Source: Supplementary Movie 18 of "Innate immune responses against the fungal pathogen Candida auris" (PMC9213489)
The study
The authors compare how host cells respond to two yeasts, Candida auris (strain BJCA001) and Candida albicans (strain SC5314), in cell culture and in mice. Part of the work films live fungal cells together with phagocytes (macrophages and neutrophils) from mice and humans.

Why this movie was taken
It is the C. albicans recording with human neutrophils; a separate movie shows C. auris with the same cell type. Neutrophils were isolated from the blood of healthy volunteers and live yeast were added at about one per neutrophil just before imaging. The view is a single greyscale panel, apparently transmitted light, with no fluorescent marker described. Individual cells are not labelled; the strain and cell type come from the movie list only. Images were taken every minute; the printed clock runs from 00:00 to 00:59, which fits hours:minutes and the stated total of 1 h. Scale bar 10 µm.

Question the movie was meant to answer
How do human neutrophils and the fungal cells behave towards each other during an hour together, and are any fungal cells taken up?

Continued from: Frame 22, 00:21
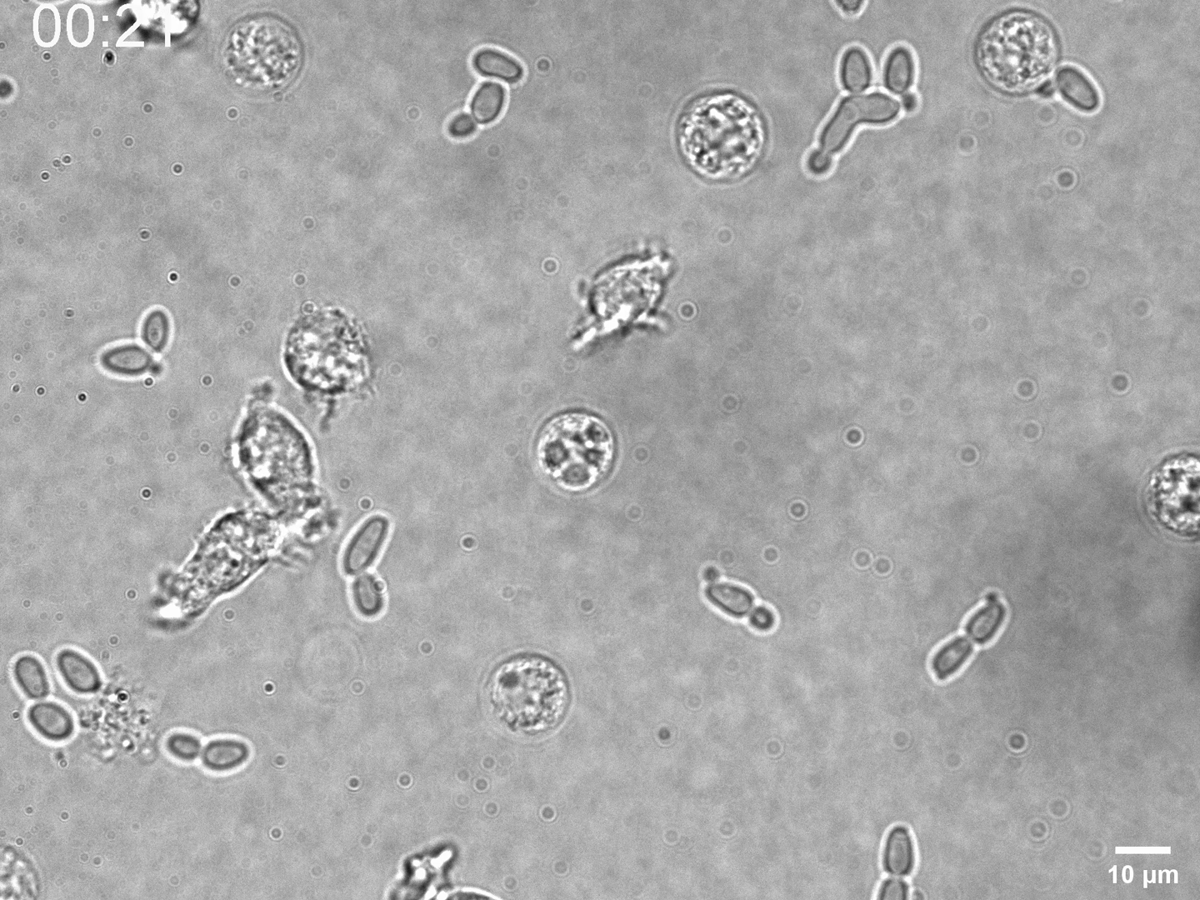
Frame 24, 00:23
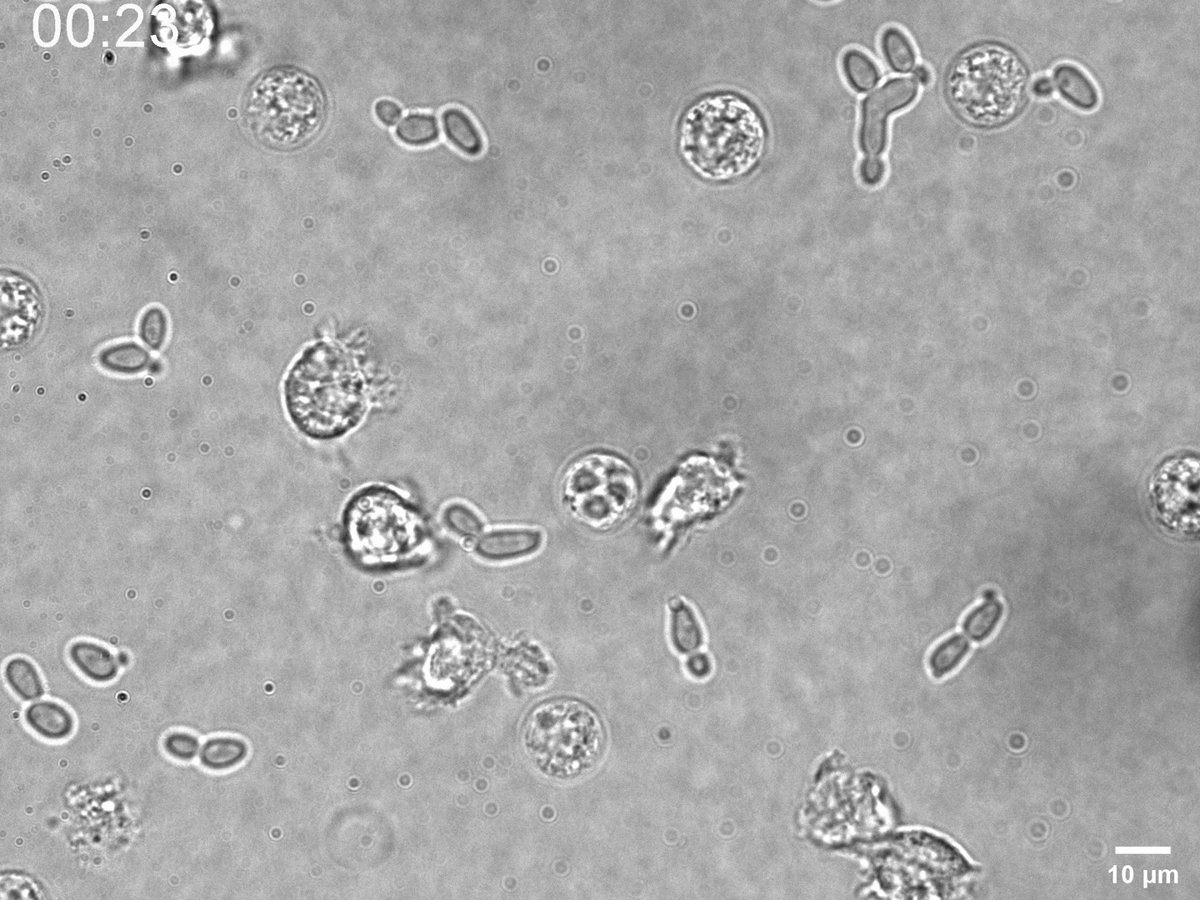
The two crawlers now reach the elongated mother-bud pair and push it rather than swallow it. By 00:22 they have contracted into compact, refractile bodies pressed together, and one touches the bud. By 00:23 the pair has swung round and moved about 23 µm, with both yeast still outlined outside. One neutrophil stays rounded close beside them. The other is ragged and spread about 25 µm away, joined by a narrow neck to a granular lobe that is probably a stretched extension or rear. Their contraction suggests brief myosin-driven tightening and weaker adhesion, but no cup follows, so a shared yeast cue is possible yet unproven.

Another crawler speeds from about 10 to 29 µm/min and stops against the lobed central neutrophil, another neutrophil-neutrophil contact. Two neutrophils enter where a yeast pair had been, but that pair was already sliding out of view, so its loss is not evidence of uptake.

The granular body drifts without crawling, favouring a dying cell or fragment. The round neutrophil beside the budding yeast slides round from the mother cell to its bud and still abuts it without forming a cup.

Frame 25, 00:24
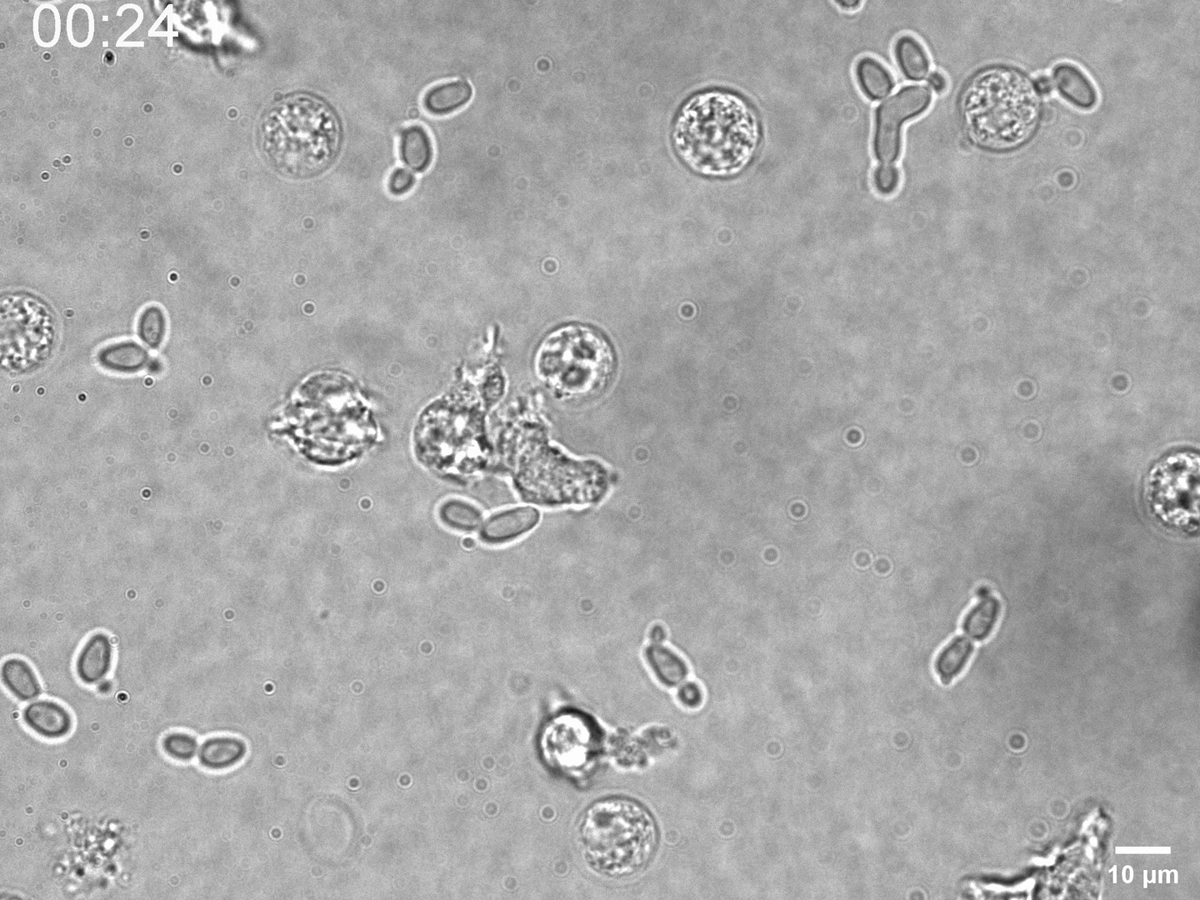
The motile neutrophils are converging on the elongated mother-bud pair but still not engulfing it. Judging by nearest positions, since a minute separates the frames, the compact neutrophil beside the pair has spread again and moved about 22 µm, while the crawler from beside the lobed cell has come about 28 µm to meet it. The newcomer touches the tip of the longer yeast, yet both yeast keep their outlines outside it. The first cell holds a dark oval body, about 4–5 µm across, in its extended process. This could be an ingested yeast or only a dense knob.

The lobed neutrophil lies about 24 µm away, still round, so it was probably pushed or carried passively. The ragged neutrophil has contracted into a refractile sphere and moved about 25 µm toward its granular lobe, making that lobe more likely a front than a trailing rear. The round neighbour in its path is also displaced.

One yeast of the upper trio has come apart from the other two, probably completed cell separation, with no neutrophil involved.

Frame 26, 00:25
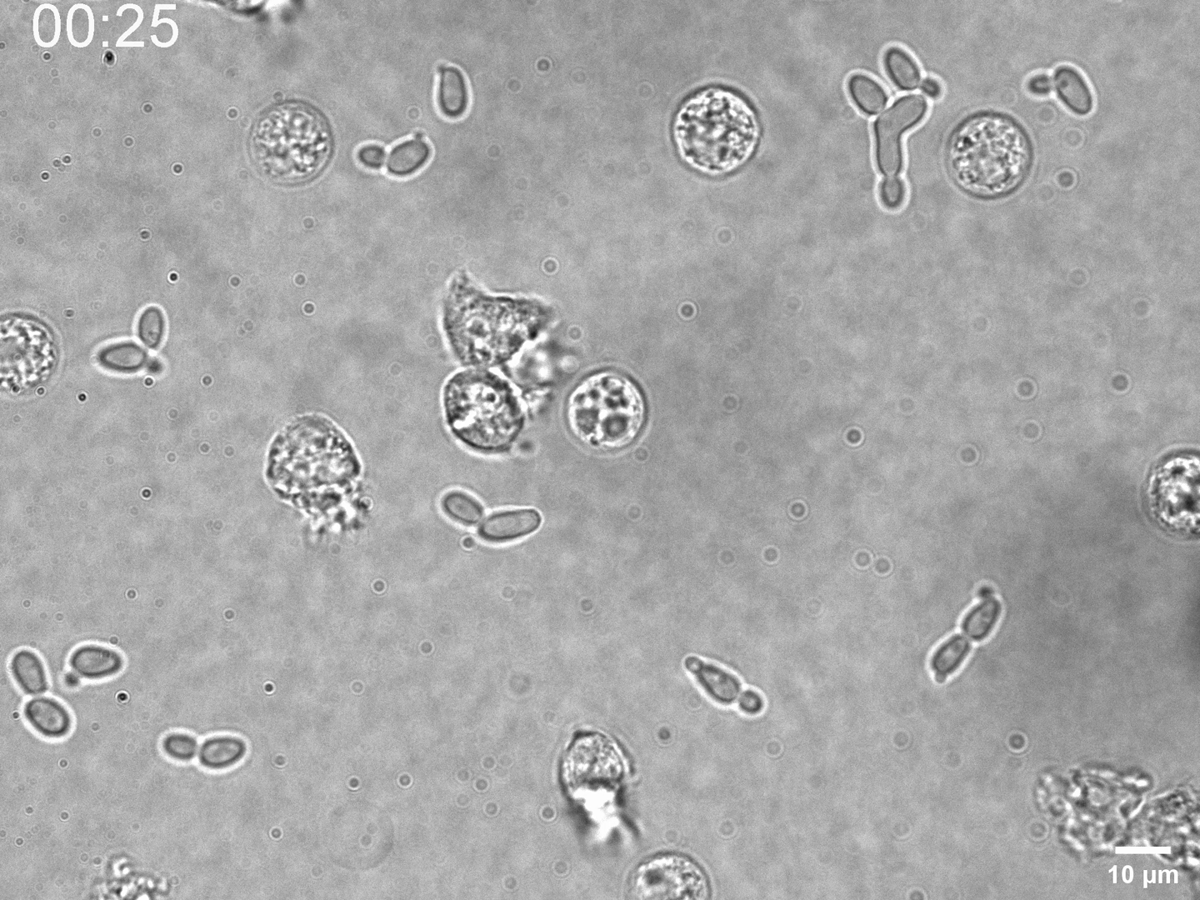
The two motile neutrophils abandon the elongated mother-bud pair without swallowing it, so touching its tip did not commit either to phagocytosis. Both yeast stay in place with intact outlines, while the neutrophils now lie one against the other on the far side, one spread with a pointed corner, one compact. Their overlap hides which is which. The dark oval body in the extended process can no longer be made out, so it was weak evidence of an ingested yeast. The lobed neutrophil, still round, has shifted about 10 µm, probably passively; its dark bodies number about half a dozen of uneven size, so some may be vacuoles rather than nuclear lobes.

Other neutrophils are re-polarising away from yeast. The spiky cell beside the pair has gathered its ruffles into one ragged side. The refractile sphere has lost its granular lobe and points a bright, probably lifted process elsewhere, so calling that lobe a front was premature. Near the branched cluster, a round neutrophil separates from a budding yeast without a cup.

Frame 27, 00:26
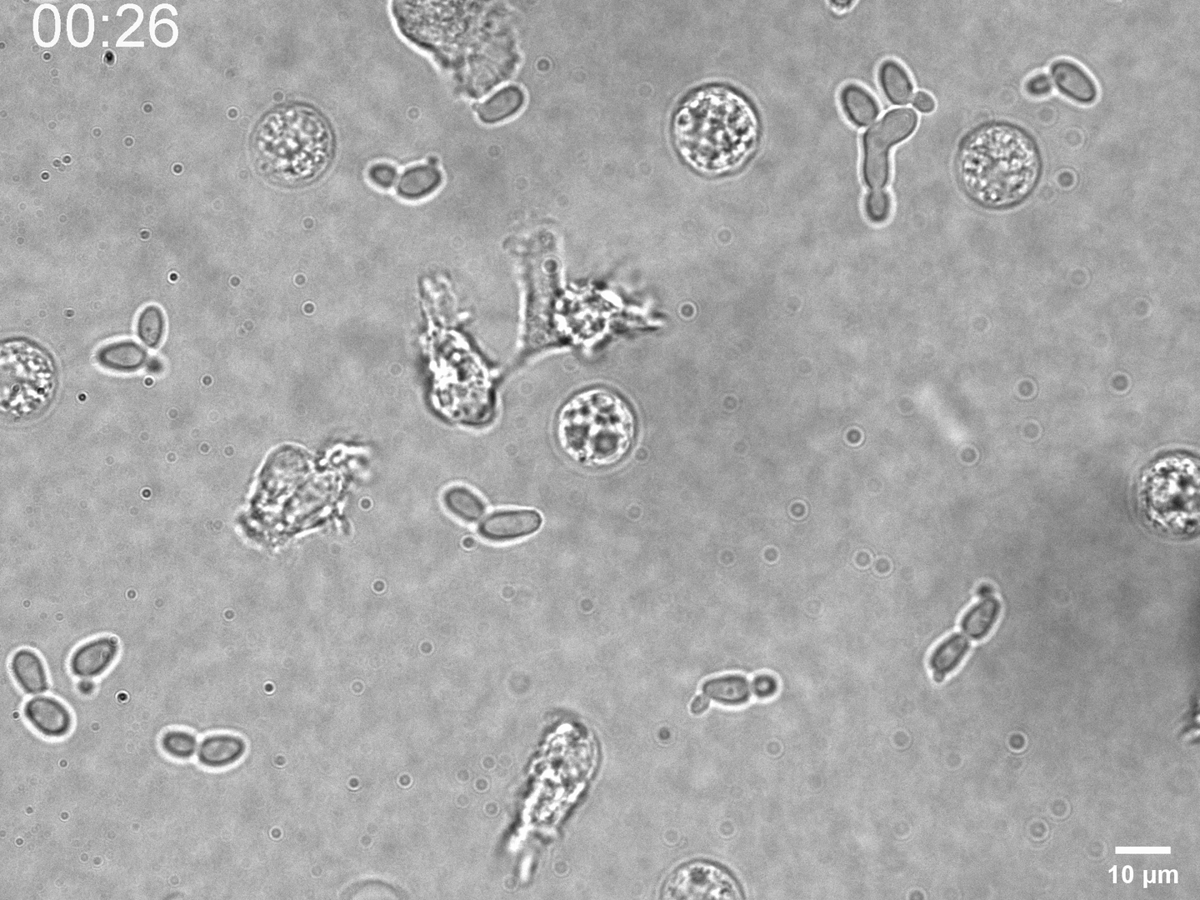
The two neutrophils that had been pressed together are pulling apart, still joined by a thin strand about 10–15 µm long. Such strands form when membrane stays adhered while actin-driven fronts crawl apart, so it is probably a stretched retraction tether. One neutrophil has lengthened, with a ragged process pointing away from the elongated mother-bud pair, which remains uneaten. On the other side, a thin granular sheet adjoins a compact, spiky refractile body. This could be one cell with a flattened lamella and a lifted body, or two overlapping cells, since a blurred, probably lifted mass already lay there at 00:25.

A large spread neutrophil has come in from above and its ragged end now touches the single yeast, which has turned and shifted about 9 µm. The yeast's whole outline stays outside, so this is contact or pushing, not yet uptake.

The spiky neutrophil now has ragged edges on opposite sides, so its single polarity did not last. The refractile neutrophil has elongated, consistent with re-spreading. No clear hyphae appear.

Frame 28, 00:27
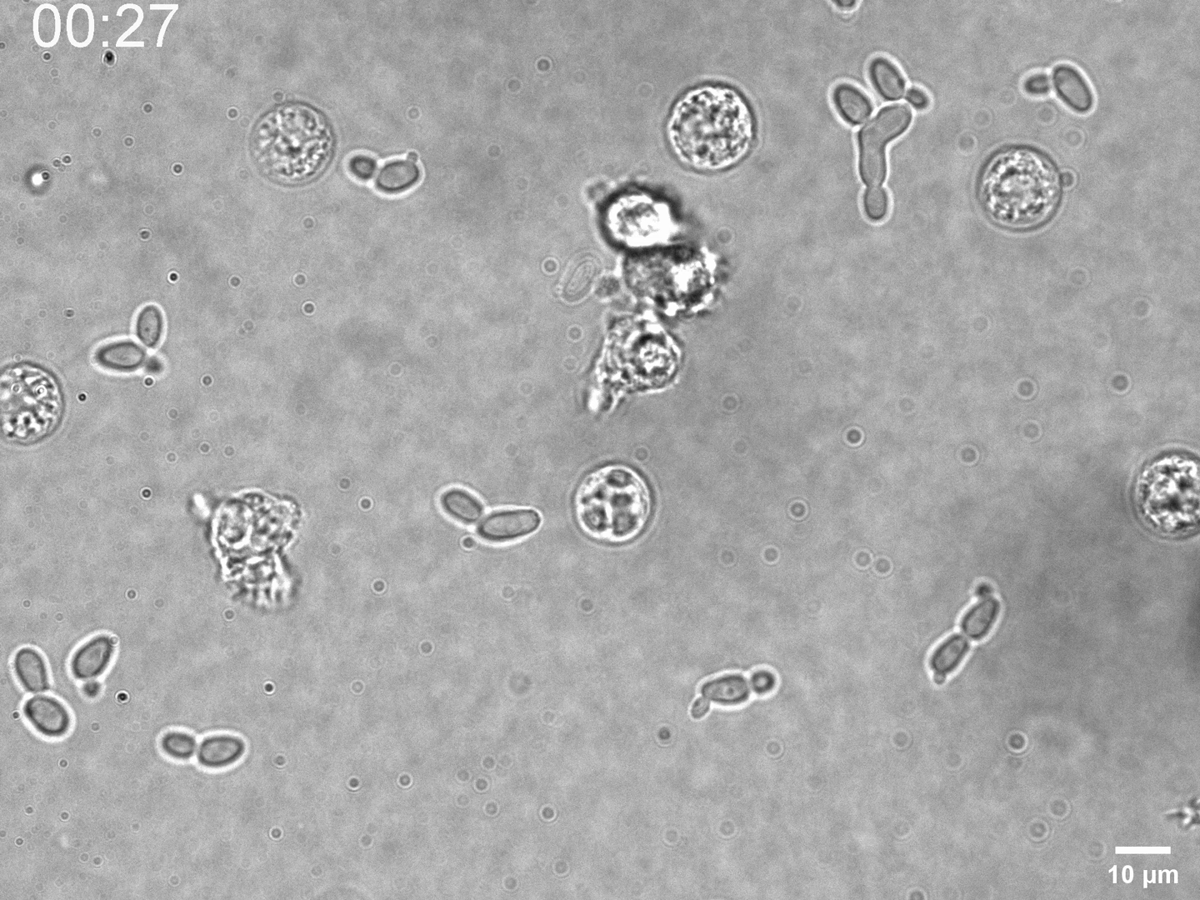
The single yeast touched by the large spread neutrophil has left its place, but it has more likely been carried along than swallowed. A faint oval as long as that yeast, about 9 µm, now lies free beside three stacked neutrophils, roughly 36 µm from where the yeast was. Its paleness fits a yeast lifted out of focus or lying under a thin lamella, although a membrane remnant cannot be excluded. The spread neutrophil itself either left the field or, if it moved about 45 µm in the minute, is one of the stacked three.

The thin tether between the two separating neutrophils has gone, and the stacked cells have probably drawn back together. Two are compact and strongly refractile, consistent with contraction and weaker adhesion; the third has a ragged process and a ring-like interior that is not clearly a phagosome.

The lobed neutrophil, still round, has shifted about 14 µm to near the uneaten elongated pair, probably passively. Four dark lobes now favour a segmented nucleus. The spiky neutrophil has re-polarised again, with a ragged side opposite a small knob.

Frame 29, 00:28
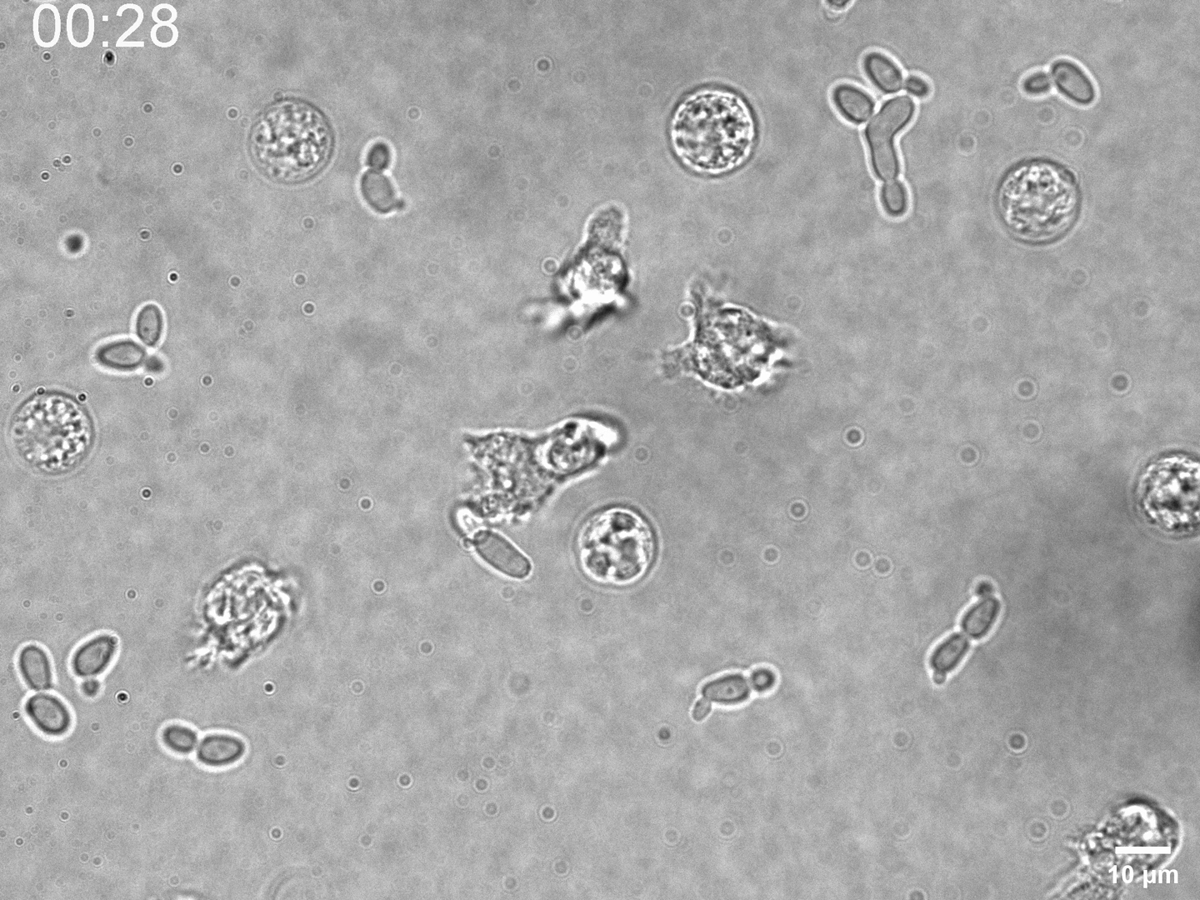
The cluster of three neutrophils breaks up, and one of them returns to the elongated mother-bud pair with a broad actin-rich front, the most engaged contact this pair has had. By nearest position it is the lowest cell of the stack, having moved about 30 µm in the minute. Its ragged lamella now reaches the smaller yeast, which looks bright and tilted at the cell margin, and the pair has swung round. The larger yeast is still fully outside, so this could be the start of engulfment or another push.

An oval compartment about 10 µm long sits in this neutrophil's narrower rear, probably the ring seen before. It could be a phagosome, but a thick cell body or the nucleus would look similar.

The other two have re-spread with several protrusions each, so their compaction was reversible. The faint oval is no longer visible. It could be covered by one of these cells, out of focus or swept away, so its loss from view is not evidence of uptake. The spiky neutrophil crawls about 12 µm, ragged side leading.

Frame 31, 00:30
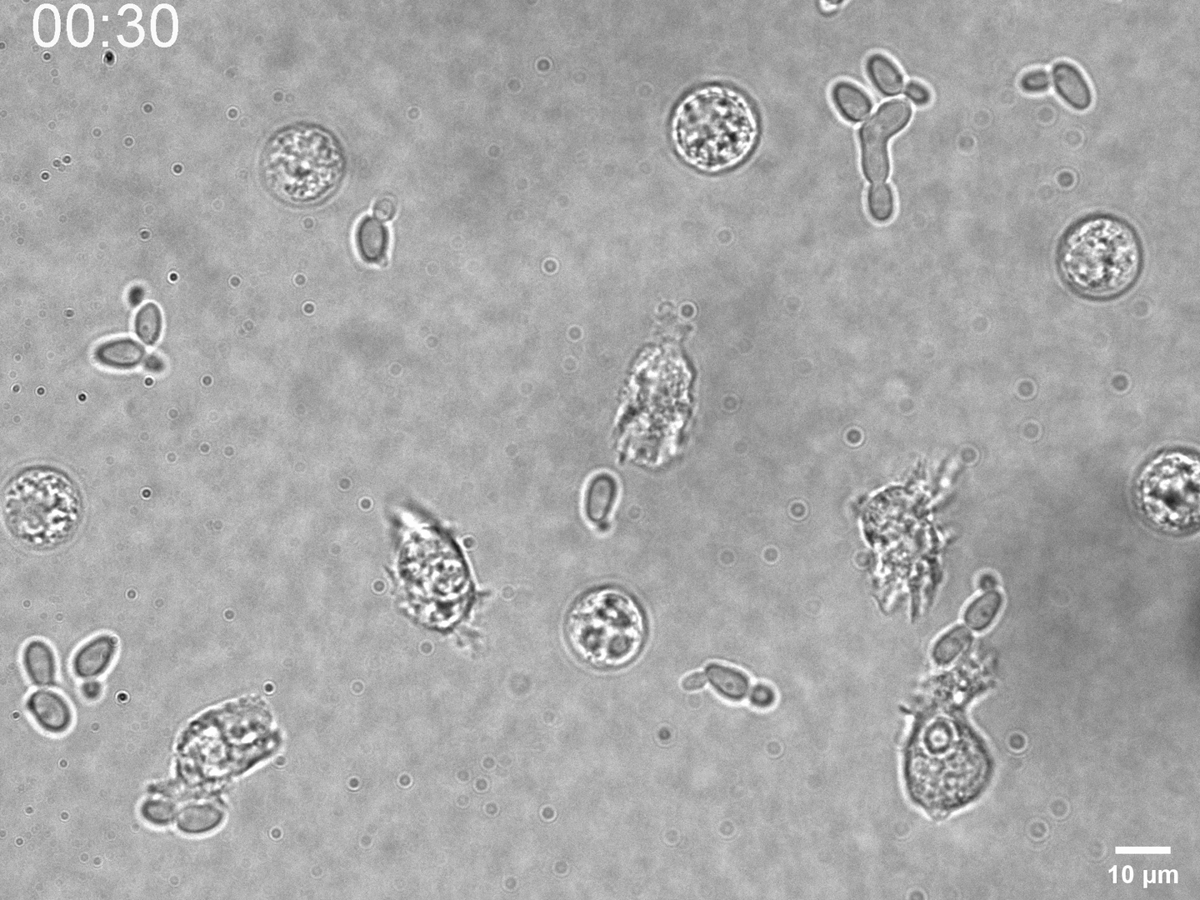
A second probable uptake has occurred, so the broad lamella noted at 00:28 was more than another push. By 00:29 that neutrophil's body covers the spot where the elongated mother-bud pair lay. At 00:30, still close by, it has spiky edges and ring-like interior outlines. The only free yeast nearby lies where its rear had been. It is about 9 µm long, shorter than the pair's 12 µm cell, and carries a small bud that the pair's smaller cell lacked. It is therefore probably the single yeast lost from view since 00:27, displaced rather than eaten. Concealment of the pair beneath the neutrophil remains possible.

Motile neutrophils are now mostly facing fungi. One newcomer extends a granular lobe over the end of another yeast pair; its round compartment, about 6 µm across, may be an earlier-formed phagosome or a vacuole. A second approaches that pair at 21–27 µm/min, consistent with a shared attractant, and a third nears the free yeast. The spiky neutrophil pushes a pair about 12 µm, its edge still against the neck, without engulfing it.

